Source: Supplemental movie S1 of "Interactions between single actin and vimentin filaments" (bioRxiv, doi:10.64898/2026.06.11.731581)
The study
The authors hold purified single filaments between beads in four optical traps inside a microfluidic flow cell, cross one actin and one vimentin filament, move one relative to the other, and record forces with simultaneous confocal imaging. No crosslinking proteins are added. There are no cells in this experiment.

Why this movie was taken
It is an example of the crossed-filament test in configuration 1. The vertical filament is actin (rabbit skeletal muscle, ATTO488, shown cyan, phalloidin-stabilized); the horizontal filament is recombinant vimentin (ATTO647N, shown red). The round objects at the filament ends are streptavidin-coated polystyrene beads, about 4.4-4.8 µm wide. The vertical bead pair is moved across the horizontal filament at about 0.27 µm/s; the left-right pair is not actively moved. Single panel, 5 frames, printed clock from 0.00 to 10.80 s. Scale bar 5 µm. The exact buffer is not stated for this movie.

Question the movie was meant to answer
What happens to the shape, position and integrity of each filament as the actin filament is moved across the vimentin filament?

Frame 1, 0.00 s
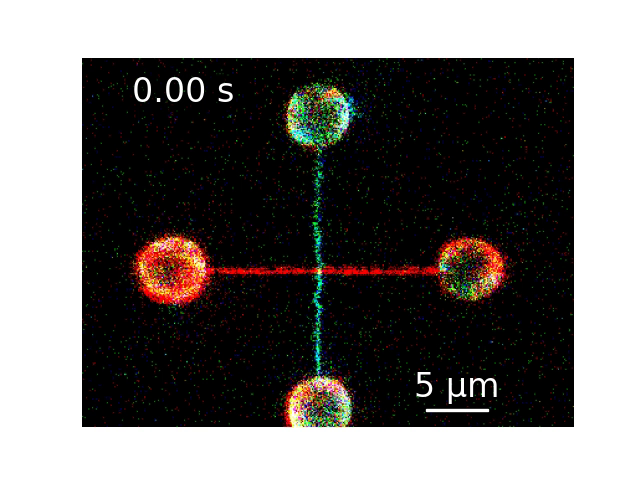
Two cytoskeletal polymers are held crossed in a minimal system, where any coupling must come from the proteins themselves because no crosslinkers are added. Actin is a polar helix of globular subunits, fairly stiff but breaking at small strain, and here phalloidin stabilizes it against depolymerization. Vimentin is a nonpolar bundle of coiled-coil subunits, which other work shows to be more flexible and able to stretch to several times its length. In cells the two networks interpenetrate, and linkers such as plectin can join them; whether the bare filaments also bind or rub is the question here. If they merely slide, both should stay nearly straight. If they stick while actin is carried along its own length, actin should pull vimentin into a V and gain tension on one side of the contact, until the contact lets go or a filament fails.

At the start, both filaments are intact and span their bead pairs over roughly 18 µm, crossing near the middle of each. Vimentin runs straight with no kink at the crossing, so no sideways load is evident. Actin wavers by a few tenths of a micrometre on both sides of the crossing, probably thermal fluctuation at low tension caught line by line by the scan. The overlap of the two signals is compatible with contact, but a small gap in depth would look the same.

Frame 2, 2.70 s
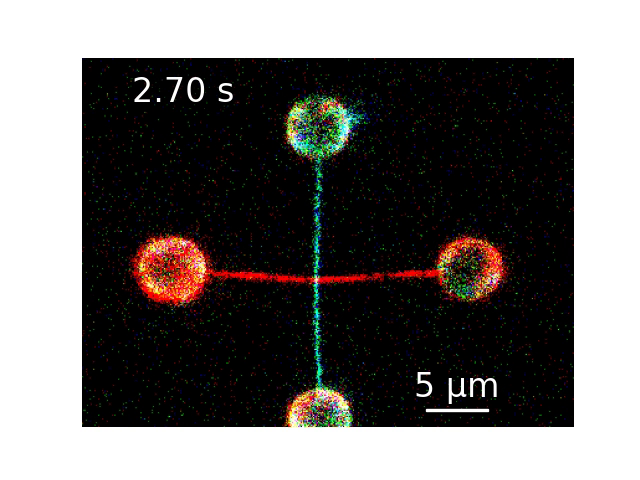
The filaments have coupled: actin is dragging vimentin sideways without any crosslinker, so the contact bears load rather than letting them slide freely. Actin's beads have carried it about 0.9 µm along its own axis, and vimentin at the crossing has followed by roughly 0.7 µm while its bead-held ends stayed nearly in place, giving a shallow V with its lowest point at actin. That shape favours a point force at real contact over a depth gap or broad fluid drag. Sticky bonds or strong friction could each do this; the shortfall of about 0.15 µm could be slight slip, or travel before the two engaged.

Because the pull runs along actin, its leading segment should gain tension and its trailing segment lose some. For now both segments are straighter than at the start, their waviness roughly halved, so the expected difference between them is not yet visible. Vimentin needs to lengthen by well under 1%, and both its arms stay deflected, so the faint gap in one is probably uneven signal, not a break.

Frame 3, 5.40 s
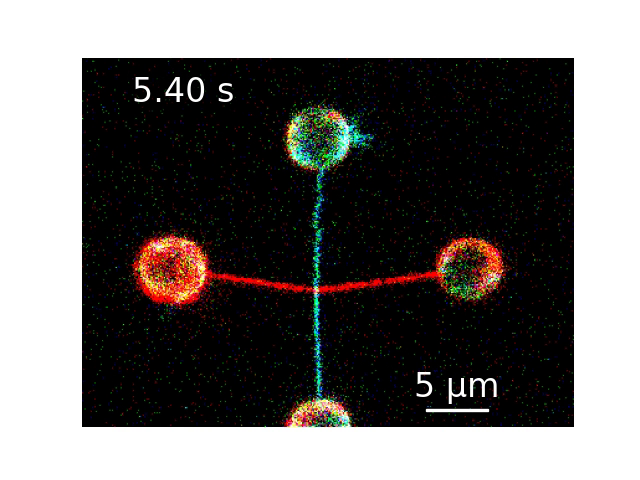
The contact between actin and vimentin is holding under a rising load. Actin's beads moved another 0.9 µm and the crossing about 0.8 µm, and its distance from the trailing actin bead hardly changed, so no clear slip along actin is resolved. The mismatch noted earlier has not clearly grown, which favours a lasting bond or static friction over continuous sliding. Ordinary viscous drag at constant speed should level off, yet vimentin's V keeps deepening, to roughly 1.3 µm below its points of attachment.

As its arms tilt by about 8–9°, vimentin's tension opposes actin more directly, so the contact force must rise. The geometry requires only about 1% extension, small for a polymer known to stretch several-fold. Vimentin's earlier faint gap is now filled, supporting uneven signal over breakage. Actin is also intact, and its two segments now differ: the trailing one wavers again by about 0.1 µm, while the leading one is about three times straighter, as expected if the contact adds tension ahead of itself only.

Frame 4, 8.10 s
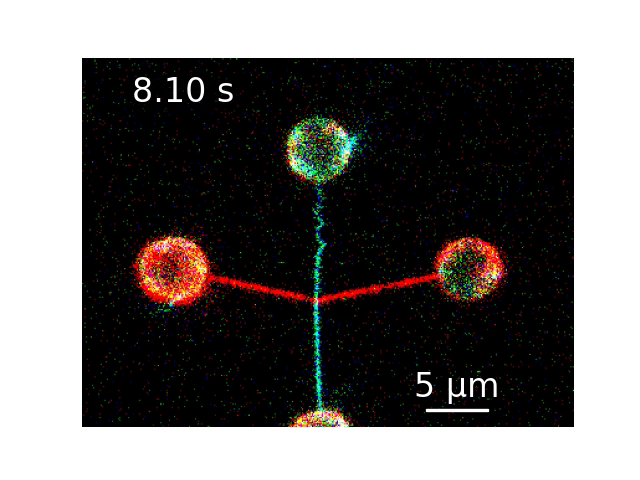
The actin–vimentin contact is still holding under the largest load so far. Actin's beads advanced by nearly 0.9 µm and the crossing by about 0.8 µm; since the V first appeared the crossing has fallen only about 0.2 µm behind the trailing bead, so slip is small and could instead be slack or yielding. Vimentin has deepened to a V of about 1.9 µm with nearly straight arms tilted about 12°, as expected for a tensed polymer loaded at one point. The geometry implies roughly 2% extension, less if its beads yield slightly inward. Vimentin's attachment points have shifted about 0.4 µm toward the pull, and its arms still point to the bead centres, as they would if the trapped beads turn freely to align with the tension.

Actin's leading segment remains very straight, and the bead ahead of it lags by nearly 0.1 µm, near the limit of measurement but in the direction extra tension would pull it. Its trailing segment wanders by up to about 0.4 µm, no more on average than before loading. The contact therefore probably adds tension ahead of itself while the trailing segment stays at low tension and fluctuates thermally, with line scanning making this motion look jagged; scan noise alone should roughen both segments. The sharp bend is therefore probably not a fracture: actin remains traceable to its bead, and vimentin is continuous. A lasting bond and static friction remain indistinguishable.

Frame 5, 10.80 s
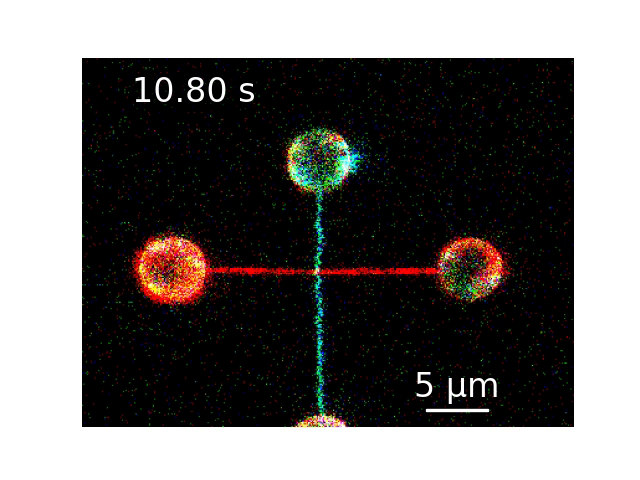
The actin–vimentin contact has let go, and it failed before either filament did. Actin's beads kept moving in the same direction, yet the crossing sprang back about 2.3 µm and now sits roughly 3 µm closer to actin's trailing bead. Vimentin has recoiled to a nearly straight line, so the V was elastic and no lasting stretch is resolved. The release fell between frames, so its speed is unknown. Loss of nearly all deflection favours rupture of one or a few noncovalent bonds over steady sliding friction, although stick-slip could look similar, and no load-bearing rebinding is evident.

Actin's sharp bend has gone and its two segments look similarly wavy, as expected once tension evens out: the leading segment has more than doubled its waviness, so it has lost the extra tension it carried. Actin's continuity through the former bend supports a fluctuation over a fracture. Vimentin's beads have relaxed apart by about 0.2 µm, showing that they were drawn inward under load; allowing for this, vimentin's extension before release was probably a little under 2%.

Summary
This minimal system tests whether bare actin and vimentin can transmit force without crosslinkers. At 0.00 s the filaments cross with vimentin straight and unloaded. By 2.70 s actin is dragging vimentin sideways, and by 5.40 s the crossing has moved about 1.6 µm, nearly keeping pace with actin's beads. Vimentin acts as a tensed string loaded at one point: as its arms tilt, it resists actin's pull more directly, so contact force should rise. At 8.10 s the crossing has moved about 2.3 µm. Actin's leading segment is about three times straighter than at the start, while its trailing segment is as wavy as before loading, so the contact probably adds tension only ahead of itself.

Between 8.10 and 10.80 s the contact fails. Vimentin returns to its starting line although actin's beads continue to about 3.6 µm, and actin's two segments again look alike. Noncovalent bonds are the likely link, and vimentin's tail domain is reported to bind actin (PMC11763517), but bond number and chemistry are not visible here. The release speed is also unresolved.

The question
The movie answers the question clearly for shape, position and integrity, in this one pair. Vimentin is pulled into a deepening V (2.70–8.10 s), then returns to nearly straight in its original position (10.80 s). Actin moves with its beads; its leading segment straightens under load (clearest at 5.40–8.10 s) and becomes wavy again on release. Neither filament visibly breaks, so the contact is the part that fails.

The mechanism is answered only partly. Little slip followed by release favours a bond that ruptures under load, but static friction or stick-slip remains possible from this movie alone. Supplemental movie S2, apparently with the same vimentin and its beads, strengthens the case for lasting bonds: there actin breaks, and a short piece stays on vimentin for about 30 s with no bead at its free end. Without the force trace, rupture force and small slip events cannot be judged, and one pair cannot show how often filaments bind.

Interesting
1. Actin's two segments act as a crude tension gauge. The leading one loses its waviness under load and regains it on release, while the trailing one does not loosen beyond its starting state. The crossing also ends about 0.3 µm nearer the trailing bead; roughly half of that arises by 2.70 s, perhaps before engagement, and the visible wander at 8.10 s needs only about 0.1 µm of excess length, so slight slip or bead yielding may supply the rest. Confidence is moderate; faster imaging with forces from both actin beads would test this.

2. The contact does not visibly re-form a load-bearing link by 10.80 s, although the filaments still overlap. This looks like a pause rather than lasting loss of binding: in movie S2, whose clock starts at 56.71 s, the vimentin again carries an actin-made V. Whether the actin is the same one is not established. Binding sites may be sparse, or recoil may have separated the filaments in depth. Confidence in the cause is low, since release may have come just before this frame. In the related vimentin–microtubule assay, added magnesium strengthened bonds and detergent made them rarer and weaker (PMC8213705); the same tests here would separate electrostatic from hydrophobic binding.

3. Vimentin's attachment points shift about 0.4 µm toward the pull by 8.10 s while its bead centres stay nearly at the same height, and its arms keep pointing to those centres. The beads therefore probably turn freely in their traps. With this turning and an inward bead shift of about 0.2 µm, vimentin's extension comes to a little under 2%, rather than the 3% expected from fixed anchors, far below the roughly 15% strain where single vimentin filaments begin to yield in other work (PMC10273143). Its clean return is thus expected. Confidence is moderate; fiducial marks on the beads would test it.

